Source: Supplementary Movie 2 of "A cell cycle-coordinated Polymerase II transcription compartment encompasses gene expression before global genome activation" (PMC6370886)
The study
The authors image RNA from native genes in living early zebrafish embryos, using fluorescently tagged antisense morpholinos that bind the transcripts, and ask how transcription relates to the rapid cleavage-stage cell cycles and to nuclear organisation.

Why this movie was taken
It follows a whole field of cells over several division cycles. The embryo, listed as transgenic Tg(Xla.Eef1a1:h2b-mRFP1), was injected with morpholinos targeting miR430 primary transcripts and imaged live by lightsheet microscopy from the 32-cell stage. Green is the miR430 morpholino; local accumulation of the probe is meant to report transcripts. Red is tagged histone H2B, marking chromatin (the panels are labelled H2B:mRuby3, whereas the file description says mRFP1). Left panel: merge; middle: miR430 alone; right: H2B alone. Frames are 51 s apart; the printed clock runs from 0 to about 1 h 58 min. Scale bar 50 µm.

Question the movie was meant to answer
When and where in the embryo is miR430 transcript signal detected, and how does it relate to the nuclei and their division cycles?

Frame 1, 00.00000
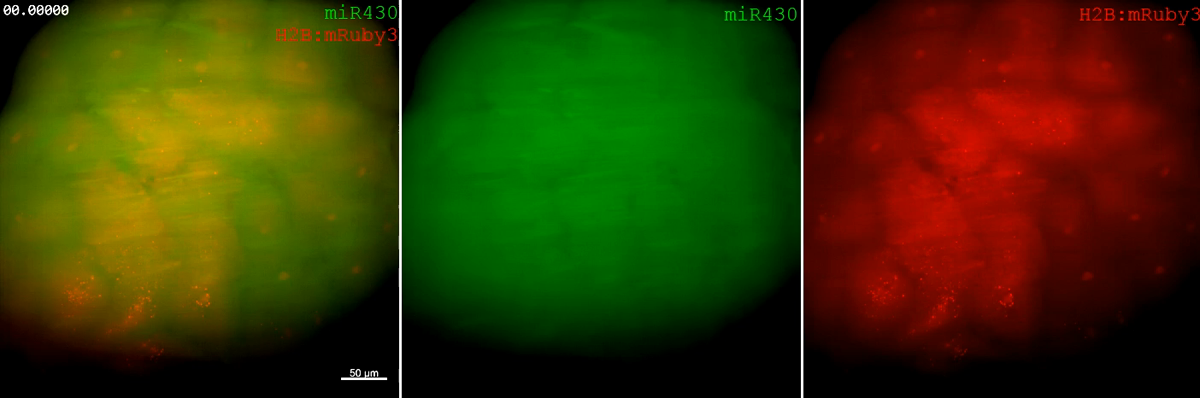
The embryo is a cleavage-stage zebrafish blastoderm, a mound of large blastomeres dividing on maternally supplied RNA and protein. In zebrafish at this stage, cycles are known to last roughly 15 minutes and alternate DNA replication with mitosis almost without gap phases, leaving little time to transcribe before chromosomes condense. The miR430 genes, clustered in many copies, are among the first the embryo switches on, and their microRNAs later help clear maternal messages. The antisense morpholino diffuses freely, so only transcripts accumulating at one place, such as nascent RNA at the gene cluster, should concentrate it into a spot; H2B shows where the chromatin is and when it divides.

At the start, the embryo gives no sign of localised miR430 transcripts: the probe fills the cytoplasm evenly, without nuclear foci, though weak transcription could be lost in that background. Much H2B also lies in the cytoplasm, as expected when a large histone pool serves few nuclei, and its level differs between blastomeres, probably through uneven inheritance. Small, faint compact H2B patches in several cells are probably chromatin, too blurred to stage. The sharper puncta, many clustered in cells near one margin, are too small and numerous to be whole nuclei and may be aggregates or granules.

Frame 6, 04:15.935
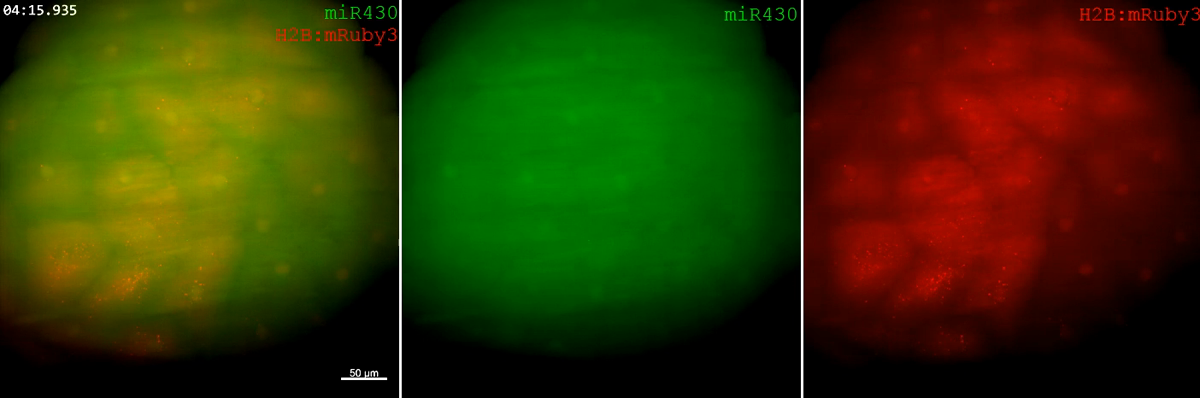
The blastomeres are probably leaving mitosis and rebuilding interphase nuclei. Several faint, compact H2B patches have become rounder and easier to see, as expected if chromosomes are decondensing and histone is being imported. The cells also look more separate, with at least one central blastomere rounding up behind clearer borders, consistent with the end of cytokinesis, although no chromosome separation is resolved.

The miR430 probe now brightens slightly in a few round patches that coincide with H2B-marked nuclei, first clear in the last minute or two. Each patch is broad and weak, about the size of a nucleus, so it more likely reflects morpholino entering or being retained in the new nuclei than transcripts gathered at the gene cluster. Sparse transcripts remain possible, but no sharp focus stands out.

The H2B puncta near the margin loosen from tight clusters and scatter through the cytoplasm, supporting the view that they are granules or aggregates rather than nuclei.

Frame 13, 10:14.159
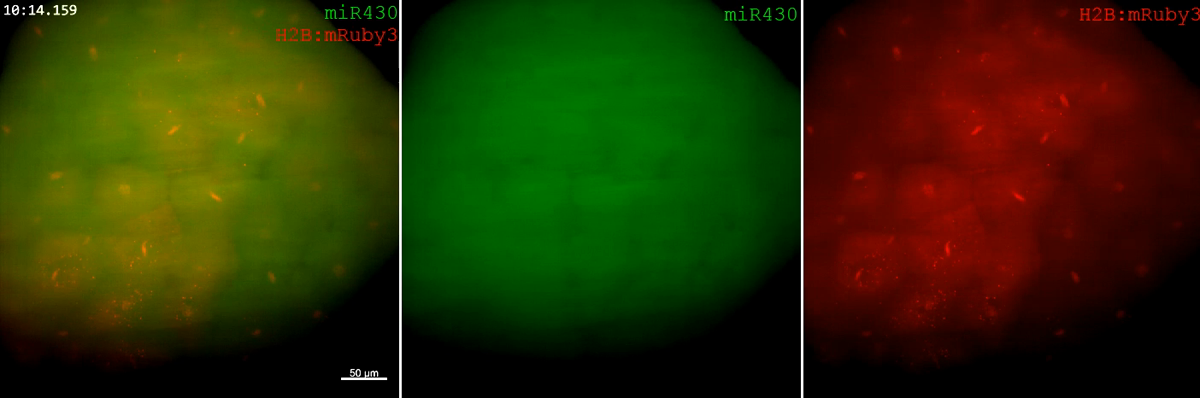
The blastomeres end a brief interphase and enter mitosis almost together. H2B stays in faint, rounded nuclei until about six minutes, then condenses into compact bright masses in a few central and neighbouring cells, with most visible cells following within two minutes. The near synchrony fits a maternal Cdk1-cyclin B oscillator running without checkpoint delays, as known at this stage. By ten minutes, many masses have become narrow single bars, probably metaphase plates seen edge-on, while a rounder one in a central cell may be a plate seen face-on. Sister chromosomes have not visibly separated.

The weak nuclear miR430 probe patches fade as H2B condenses, and none marks the plates. Nuclear envelope breakdown probably releases the morpholino into the cytoplasm, supporting general nuclear enrichment. No sharp focus appeared beforehand, so this interphase shows no detectable miR430 transcription.

In one marginal cell, H2B puncta surround the chromosomes, leaving a clearer zone, probably where the spindle excludes granules.

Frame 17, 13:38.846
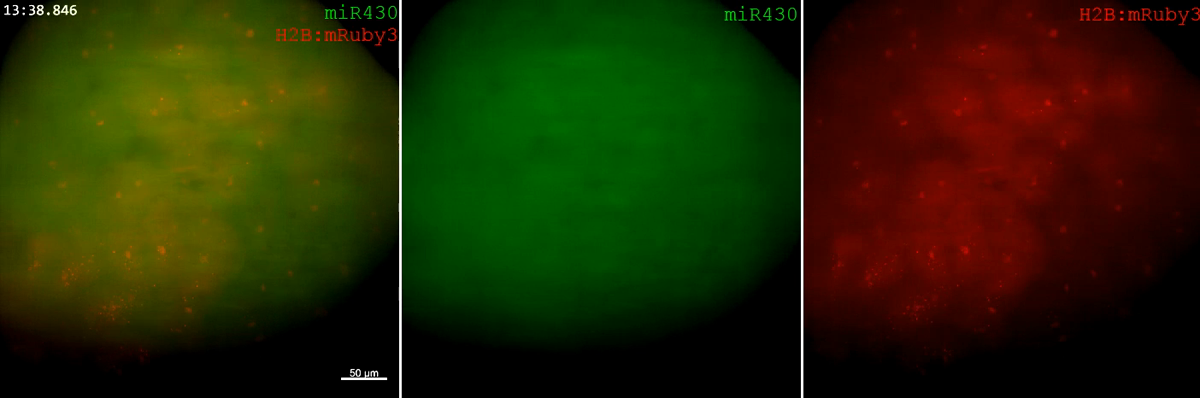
The blastomeres pass through anaphase almost together, sharing out replicated chromosomes to start the next cycle. By 11:05 several H2B plates have split into parallel bars. In one central cell, the sets are about 15 µm apart at 11:05, nearly 30 µm at 11:56 and about 35 µm at 12:47, so separation is fastest early. This probably reflects cohesin cleavage followed by spindle elongation and aster pulling, as known in these large cells. The marginal cell with the granule-free zone lags slightly, still holding a bar at 11:05.

The rounder central mass also splits within the image plane, so it was more likely a tilted or unfinished plate than one seen face-on.

By 13:38 the daughter chromosome sets are small, rounded and often dimmer, consistent with telophase, although some may have left focus. Completed cytokinesis is not resolved. The miR430 probe remains diffuse, without foci or renewed nuclear enrichment, so no transcription is detectable through this division.

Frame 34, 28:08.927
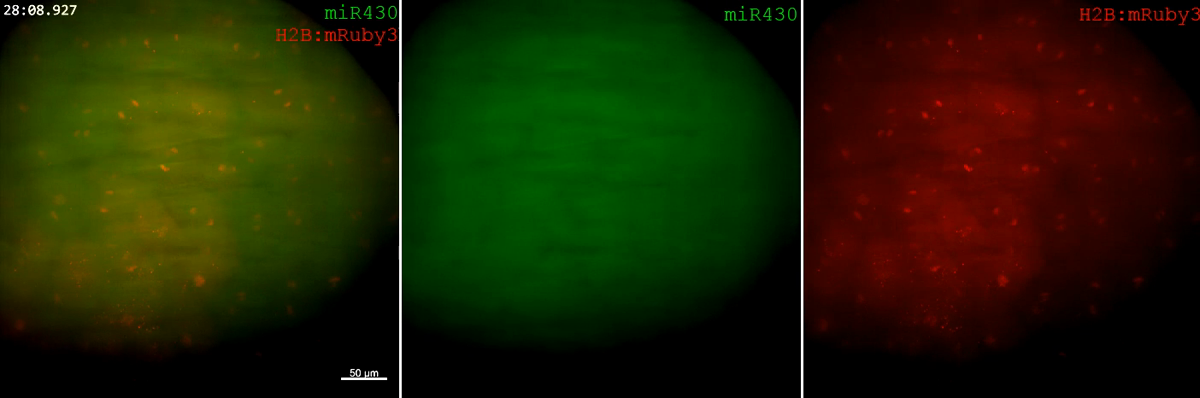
The blastomeres complete another full cycle, again without detectable miR430 transcription. The small telophase chromosome sets swell into larger, rounder, paler nuclei by about 20 minutes, as expected when chromatin decondenses, the envelope reforms and DNA is replicated. By 23:01 chromatin has condensed in several central cells, while many nuclei nearer the margin are still round. By 25:35 most cells carry bright bars, probably metaphase plates, and by 28:08 many have split into paired sets. Anaphase therefore recurs about 15 minutes after the last one, so the cycle has not visibly lengthened. The short lag toward the margin fits a mitotic wave, known in zebrafish as cells begin to lose perfect synchrony.

The miR430 probe shows at most faint, nucleus-sized brightening around 20–23 minutes, gone once plates form, and no sharp foci. This repeats the earlier behaviour, probably nuclear entry followed by release at envelope breakdown. Transcription too weak to rise above the diffuse probe remains possible.

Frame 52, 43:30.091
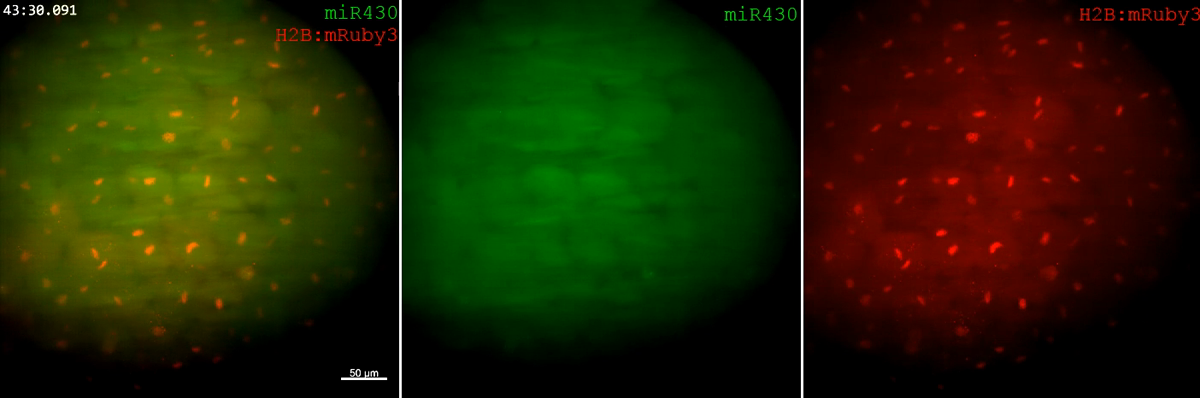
The blastomeres now give the first miR430 transcription signal that stands out from general probe retention. Divided chromosome sets are small and compact at 30:42, then swell into round, pale nuclei by about 36 minutes. Broad nuclear probe patches return, and from about 37 minutes pinpoint foci, one or two per nucleus and much smaller than the H2B-marked nucleus, appear inside some of them. They sharpen over the next three minutes and stay with the same nuclei, as expected of nascent transcripts held at the two homologous miR430 clusters. Only about a quarter of nuclei show one just before condensing. The rest keep at most the broad patch, so onset is uneven between cells or most loci are still below detection.

Mitosis begins in a few cells on one side at about 39 minutes and crosses the field within some three minutes, so the wave is plainer than before; by 43:30 most cells carry plates. The foci last until chromatin condenses. In one central cell a focus is still attached to already compact H2B at about 42 minutes, and it is gone a minute later. The nuclear patches disappear too, consistent with probe release at envelope breakdown. The broad bright areas left are cell-sized, probably cytoplasm of rounded blastomeres.

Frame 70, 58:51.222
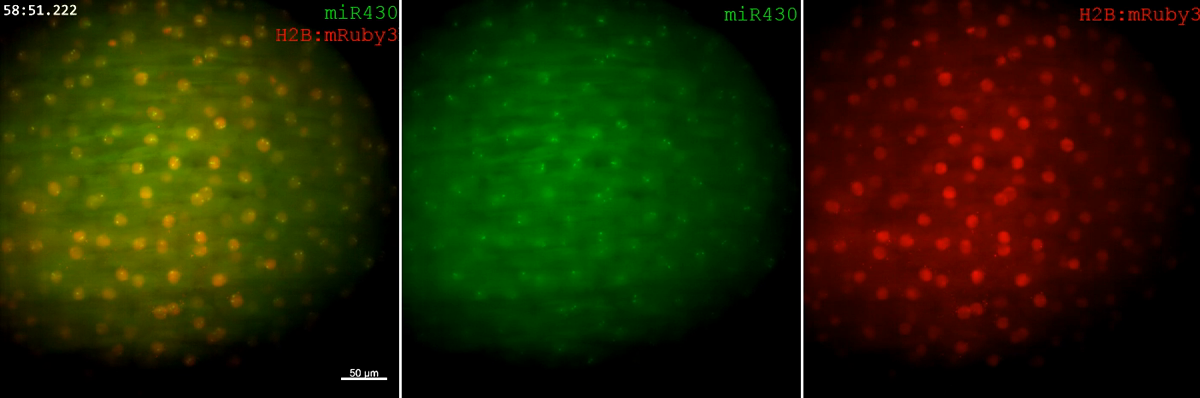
The blastomeres now switch on miR430 in most nuclei, where the previous interphase showed foci in only a minority. Anaphase spreads unevenly, with some cells already holding separated H2B sets at 46:03 while others keep plates. By 48:37 most chromatin is in small, compact daughter sets, which round up by 51:10 and swell steadily as chromatin decondenses and nuclei import histone.

The probe stays diffuse through division and early nuclear re-formation. A few faint spots emerge at about 53 minutes, first on the side that divided first, then many nuclei carry sharp foci by 56:17, brighter and more widespread at 58:51. Usually one or two foci, much smaller than the H2B-marked nucleus, fit nascent transcripts accumulating at the miR430 clusters on the two homologous chromosomes. In other zebrafish embryos such miR430 probe foci vanish when RNA polymerase II is inhibited (PMC6803375), although that control is not shown here.

Almost all nuclei are still round at 58:51, some 17 minutes after the previous condensation in the middle of the field, compared with about 16 and 18 minutes from one condensation to the next before. The cycle has therefore probably lengthened slightly, giving transcripts more time to build up.

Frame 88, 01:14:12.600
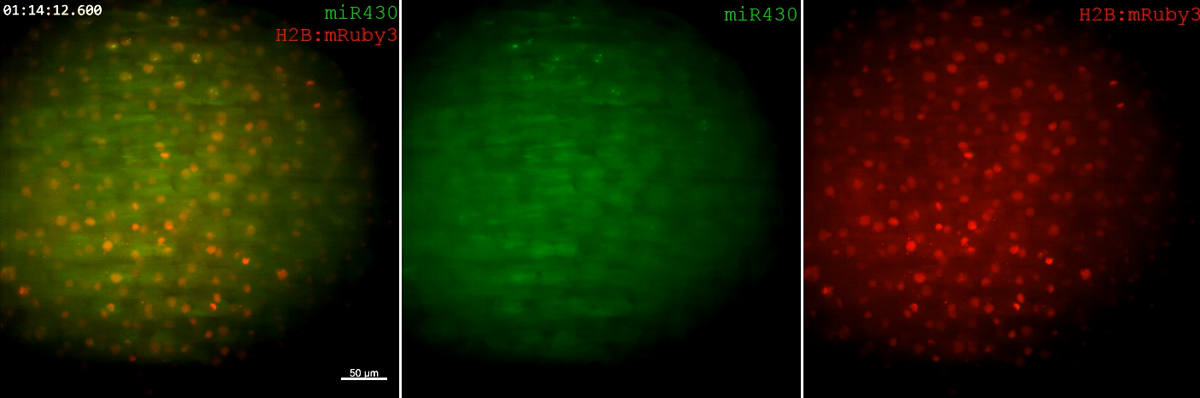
The blastomeres show miR430 transcription switching off and on with each cell's own division cycle. Nuclei still in interphase keep one or two sharp probe foci, most abundant around 60–62 minutes, when some three quarters carry them. Condensation does not erase the foci at once: in several central cells they remain attached to already compact H2B masses, and about half of nuclei still show one when first condensed. Most are gone within two minutes, by the time plates form. In zebrafish the miR430 transcription bodies are known to disassemble when the nuclear envelope breaks down (PMC11021188), which fits this short delay. Whether RNA synthesis stops earlier cannot be told from a probe for the RNA.

The loss tracks each cell's entry into mitosis, not an embryo-wide change. It comes first at scattered cells on the side that led the previous wave, at about 59–62 minutes, and last on the opposite side, up to about 71 minutes, where many round nuclei still carry foci at 66 minutes and compact bright chromatin remains at 74. Nuclei on the leading side, already rounded, regain foci from about 72 minutes, so transcription resumes early after division. Chromatin condenses about 21 minutes after the previous time, confirming a longer cycle.

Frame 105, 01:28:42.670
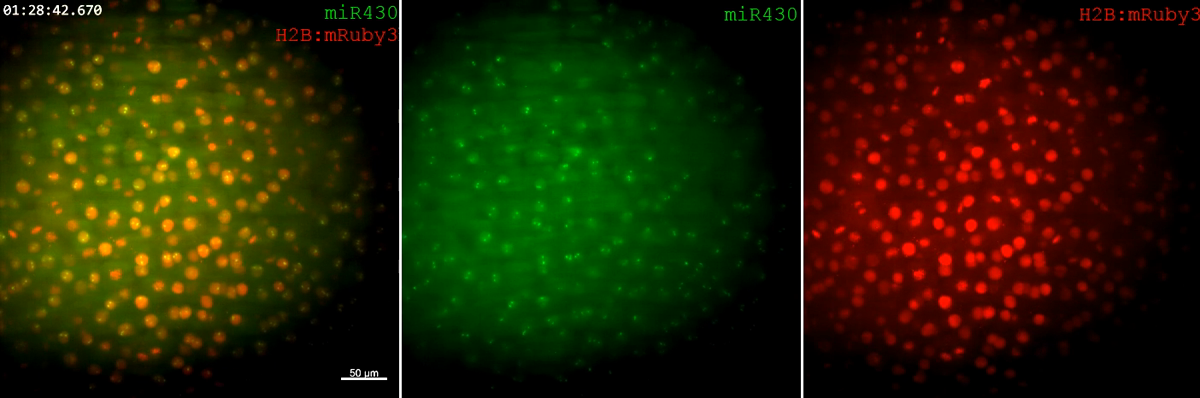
The blastomeres go through a longer interphase in which miR430 transcription becomes nearly embryo-wide. Foci spread from the side that left mitosis first to most of the field by 79 minutes, following the order in which cells divided, and by 83–86 minutes 80–90% of nuclei carry them. One or two foci per nucleus still fit activity at the two homologous gene clusters. The diffuse probe changes little as the foci strengthen, so a fading background does not explain them; transcripts are accumulating at the loci.

Nuclei swell and their H2B brightens, probably through continued histone import and DNA replication, although the brightest nuclei reach the top of the display range and can no longer be compared. The first scattered cells form irregular masses or plates from about 81–83 minutes, and many more by 88, most of them keeping their foci until condensation. Many neighbours stay round with foci. The time between condensations has therefore grown beyond 20 minutes, to nearer 30 in many cells, and synchrony is breaking down cell by cell. This fits the known approach to the mid-blastula transition, when checkpoint activity and falling levels of replication factors slow the cycle, although neither is visible here.

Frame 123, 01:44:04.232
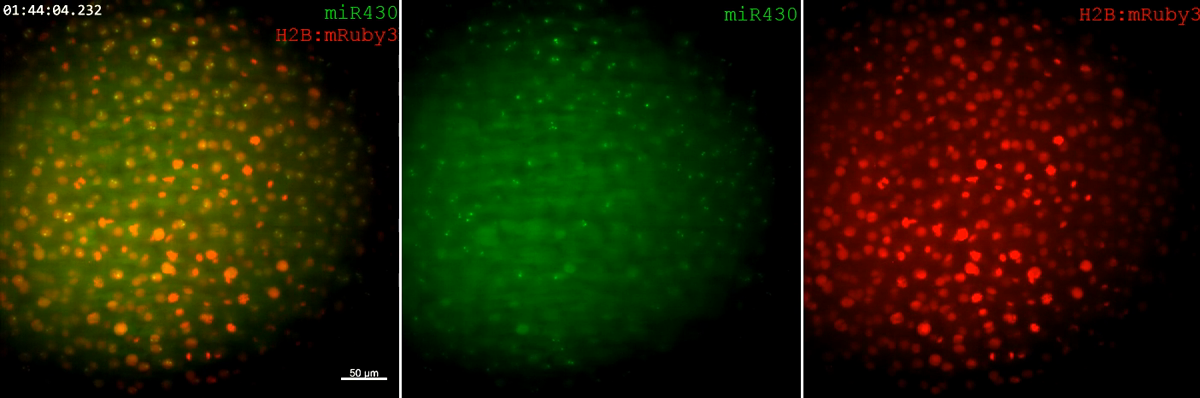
The blastomeres pass through another division, now so staggered that miR430 transcription winds down in some cells while it restarts in others. Plates and separating H2B sets are many by 91–94 minutes on the side that leads the wave, and mitosis is still under way in central and late-dividing regions at 104 minutes.

The way foci end now depends on how long interphase lasts. Cells that condensed before about 87 minutes kept strong foci until then. In cells that condense after about 94 minutes, foci are strongest some 11 minutes beforehand and lose about two thirds of their contrast while the nucleus stays round and keeps enlarging, many leaving only a broad nuclear patch. The locus therefore probably falls silent, or its transcripts disperse, before mitosis in a long interphase. New daughters brighten in the same frames, so bleaching or exhausted probe is unlikely. Two large nuclei on one flank, sisters formed at about 77 minutes, are still round at 104 minutes; their foci are lost by about 94 and 103.

Foci reappear in small daughter nuclei on the leading side from about 95 minutes and spread by 104, while late-dividing regions remain mostly without them. Restart again follows mitotic exit.

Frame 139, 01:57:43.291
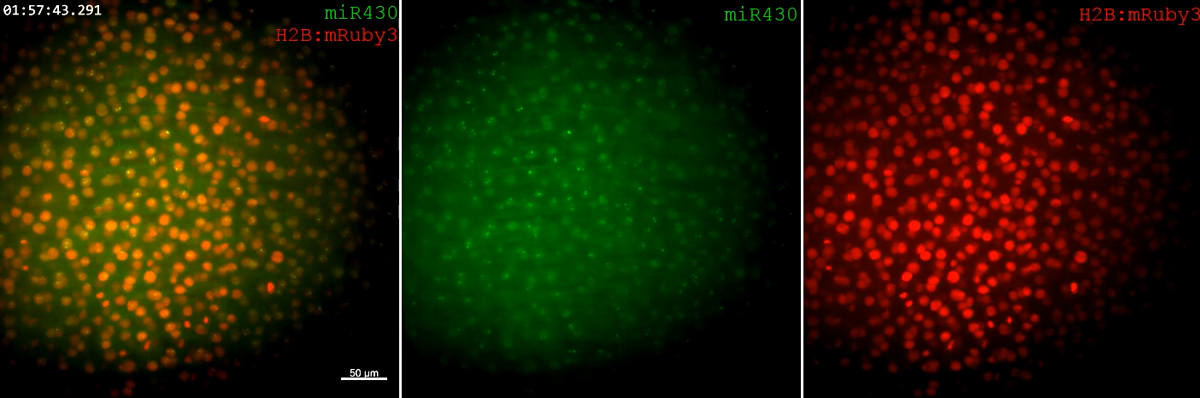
The blastomeres finish their staggered division and settle into a prolonged interphase, with miR430 transcription restarting across most of the field. The large central nuclei that looked irregular at 104 minutes condense and give way to small, compact H2B masses by about 108 minutes. From 111 minutes nearly all nuclei are round, with a few mitotic figures left toward the late-dividing side and the flanks. The two large flank nuclei lag far behind: one condenses only at about 115 minutes and its sister is still round at the end, some 40 minutes after they formed, both without a sharp focus.

A few cells on the leading side form new plates from about 114 minutes, and one splits by 117, so the next division is beginning there. These first entries come about 33 minutes after the first of the previous division, compared with about 22 minutes one cycle earlier, consistent with further lengthening near the mid-blastula transition.

Probe foci follow mitotic exit again, common in central nuclei by 108–111 minutes. By the end many foci on the leading side have weakened, some leaving broad nuclear patches in round nuclei, while those on the late-dividing side are still strengthening. This opposite trend makes bleaching or probe depletion an unlikely cause and suggests transcription declines, or transcripts disperse, late in interphase.

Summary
The early zebrafish embryo alternates DNA replication and mitosis under a maternal clock, so transcription must fit into short interphases. Counting from the 32-cell start, chromosomes condense almost together at about 8 minutes, again at 22–25, then in clearer waves at 39–44 and 59–71, and in a scattered division from about 81 to beyond 104. The intervals grow from about 16 to 18, 21 and nearly 30 minutes. In the first two interphases the miR430 probe is diffuse or weakly nuclear. Sharp foci first appear at 37–42 minutes in about a quarter of nuclei, probably at the 128-cell stage, and in most nuclei from 53 minutes. They go as each cell divides (59–71 minutes), return from 72, and mark 80–90% of nuclei by 83–86. The next division removes them cell by cell, and they reappear from about 95 as daughter nuclei re-form. Longer cycles and lost synchrony fit the known approach to the mid-blastula transition.

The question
The movie answers this well for the division cycle and less surely for the first onset. Foci, usually one or two per H2B-marked nucleus, are first seen at 37–42 minutes, consistent with nascent transcripts at the two homologous gene clusters. No foci are found in the two earlier interphases, but weaker transcription could hide in the diffuse probe. Foci become nearly embryo-wide and follow the local order of mitotic exit (72–83 and 95–111 minutes). They outlast visible condensation by up to about two minutes in many cells (61–67 minutes) and are gone by the time most plates form, while interphase neighbours keep them, so the signal follows each cell's cycle. Without a control probe, locus label or transcription inhibitor, locus identity and RNA specificity are inferred; elsewhere such foci are lost when RNA polymerase II is blocked (PMC6803375).

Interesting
First, foci fade before mitosis only when interphase is long. Cells condensing by 87 minutes keep strong foci to the end, whereas those condensing after 94 minutes lose about two thirds of their focus contrast over the preceding 11 minutes in round nuclei. I am fairly confident, because new daughters brighten in the same frames, which argues against bleaching. Transcription may run as a burst of limited length, or transcripts may leave the locus. Imaging elongating RNA polymerase II with a DNA-bound locus label would separate these.

Second, a few cells divide very late. Two sister nuclei formed at about 77 minutes: one condenses only at about 115 and the other is still round at the end. They could reflect delayed replication, a checkpoint or abnormal ploidy; I am unsure. Lineage tracking, a PCNA reporter, DNA measurement and Chk1 inhibition would discriminate.

Third, nuclear H2B brightens strongly until about 88 minutes. The cytoplasmic H2B decline largely parallels that of the diffuse probe, so most of it probably reflects imaging or bleaching and it does not show histone being used up. In other work free histone per cell volume changes little over these stages while its nuclear concentration falls and helps set activation (PMC5451213). Calibrated nuclear-to-cytoplasmic H2B would test this here.

